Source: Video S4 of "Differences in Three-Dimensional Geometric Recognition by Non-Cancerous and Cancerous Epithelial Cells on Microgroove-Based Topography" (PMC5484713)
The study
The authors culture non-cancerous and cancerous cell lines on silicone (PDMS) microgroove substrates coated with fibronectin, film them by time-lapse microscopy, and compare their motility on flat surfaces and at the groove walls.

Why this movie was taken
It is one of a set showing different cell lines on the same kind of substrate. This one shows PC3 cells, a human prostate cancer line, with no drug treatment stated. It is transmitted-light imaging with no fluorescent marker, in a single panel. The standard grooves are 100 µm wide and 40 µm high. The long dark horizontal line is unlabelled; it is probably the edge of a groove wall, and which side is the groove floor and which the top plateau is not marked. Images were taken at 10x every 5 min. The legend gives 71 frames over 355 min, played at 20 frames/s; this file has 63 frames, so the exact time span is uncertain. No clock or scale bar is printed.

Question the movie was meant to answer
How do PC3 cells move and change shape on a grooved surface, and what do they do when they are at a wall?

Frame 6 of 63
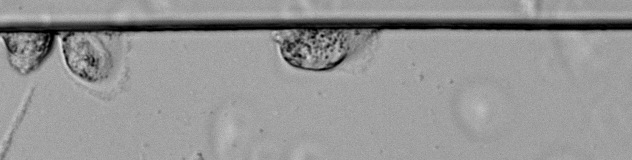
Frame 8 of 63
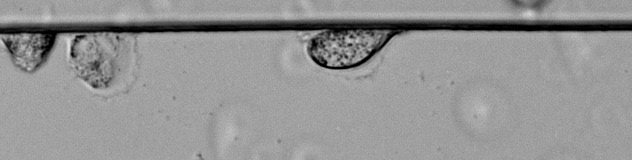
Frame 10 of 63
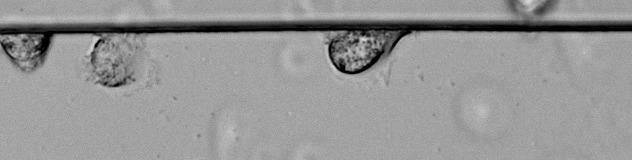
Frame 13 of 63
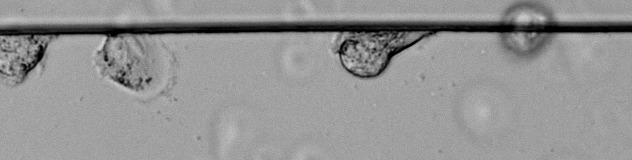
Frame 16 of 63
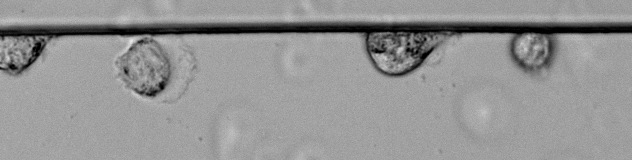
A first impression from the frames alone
A faint tapered process seems to span the far side of the wall line before the rounded cell crosses in each direction. The notes say this cell crosses without a visible protrusion. A bright narrow streak appears beyond the line at the cell's lane in frame 6, before the body enters view, and a bright spot on the wall-facing side precedes the body in frame 8. A tapered streak appears beyond the line again in frames 34 and 36, while the body is still on the near side, and the body then moves over that place in frames 37-39. If these are real processes, the cell extends a thin arm over the 40 µm step and hauls a rounded body along it. That would be active climbing without spreading. The alternative is refraction or a halo from a defocused round body next to the wall edge.

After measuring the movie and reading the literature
Climbing cancer cell reaches over wall edge first
One rounded prostate cancer cell showed a thin streak, most likely a cell projection, ahead of its body in both of its two crossings of a microscopic wall edge, which fits the climbing mechanism the authors already proposed, but whether the projection pulls the cell is untested.

Two limits come first. Nothing in this movie can test whether a process pulls the cell: there is one focal plane, no membrane marker and no perturbation. And no other movie of the five opened repeats a thin leading streak before a crossing.

A small rounded PC3 cell crosses the wall line twice. In 2 of 2 crossings by this one cell a narrow bright streak is ahead of the body. Before the first crossing it is present in frames 5-6, about 30 grey levels above background with dark flanks, and the body rim enters in frame 7. Before the return it grows outward, reaching 15, 20, 24 and at least 30 pixels beyond the line centre in frames 33-36, while the body straddles the line at frame 37. At a nominal 5 min per frame the lead is about 10 min or more, then 15-20 min. The focused side is probably the groove floor, so the order is descent then ascent (inference).

The chief worry is optics. The same cell, blurred against the wall in frames 14-15, does cast a glow of about 20 grey levels, but it is 15-18 pixels wide and reaches 12 pixels at most. The earliest ascent signal, frames 31-32, is no better than that glow and is dropped. Receding in frames 43-45, the cell shows no streak on its wall-facing side. A further result counts against a simple story: a streak-like patch beside another PC3 cell, frames 6-9, reached 24 pixels and no crossing followed. It may be a withdrawn probe or an edge effect. I put a real leading process at 0.8.

Video S5 has one RWPE2 cell that reaches broadly over the edge and withdraws, so reaching over need not lead to crossing. One S5 crossing had only a weak glow first, and an S3 crossing had no clear lead.

The paper already states that cancer cells extend lamellipodia over the walls to climb, draws this in Fig. 5, shows upward actin extensions in RWPE2 and shows a PC3 cell touching the wall with a thin process before rounding and climbing. Blebbistatin-treated cells put a fan over the edge. Osteoblasts do likewise on lower barriers.

What remains is timing, and a leading streak in descent as well as ascent, in one rounded cell. Hauling is untested. A membrane dye with z-stacks, then cutting the process, would settle it.

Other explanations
(1) Halo or refraction at the wall edge, 0.12. For: same-cell glow of +20 at the edge in frames 14-15, a streak-like patch beside an in-focus non-crossing cell, weak wide glow beside RWPE1 wall cells. Against: control glow is wide and reaches 12 px or less, the streak reaches 20-30 px with dark flanks; the descent streak is present before the body enters view. (2) Old trail or retraction fibre reused, 0.04. For: same x lane (527-535). Against: no signal in sampled frames 17-30; ascent streak grows outward. (3) Blurred front of the body rather than a distinct arm, overlapping the main explanation, about 0.1. For: flare in frame 36, width 13 px in frame 34. Against: 5-10 px in other frames versus a body of about 50 px. (4) Passive shove by the granular cell during ascent: follows contact, may contribute; does not explain the streak or the descent.

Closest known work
Nearest: PMC5484713 (opened, source): same cell line and wall; proposes and draws protrusion over the wall as the climbing mechanism, and Fig. 1c shows PC3 process contact then rounding then climbing. Left as new: only that a thin streak leads a rounded body in ascent and in descent, with frame-level timing, in one cell. PMC8924172 (opened, keyword passages): MC3T3 osteoblasts on 1-25 um barriers, lamellipodia marked on barrier tops, cells climb up and down; different cells and lower walls. PMC7145876 (opened, keyword passages): acute-angle follow-up; lamellipodial extension and adhesion drive wall migration; no climbing in the passages found. PMC3212573 (not opened): pseudopods help amoeboid cells pass obstacles; lead only.

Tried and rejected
Ascent onset at frame 31: withdrawn, frames 31-32 match the edge glow of the control. 'No signal in frames 14-16': corrected; there is a wide near-edge glow of about +20. Streak as predictor of crossing: rejected, the x about 45 streak preceded none. S5 weak glow (+2 to +6) before an upper-wall crossing: not counted as a repeat. Persistent plateau trail: rejected. The automatic spot search also returned static early debris and the body's own blurred centre; excluded by eye. The S2 kymograph test does not isolate thin streaks well, because wide bands and fading debris cross its threshold.

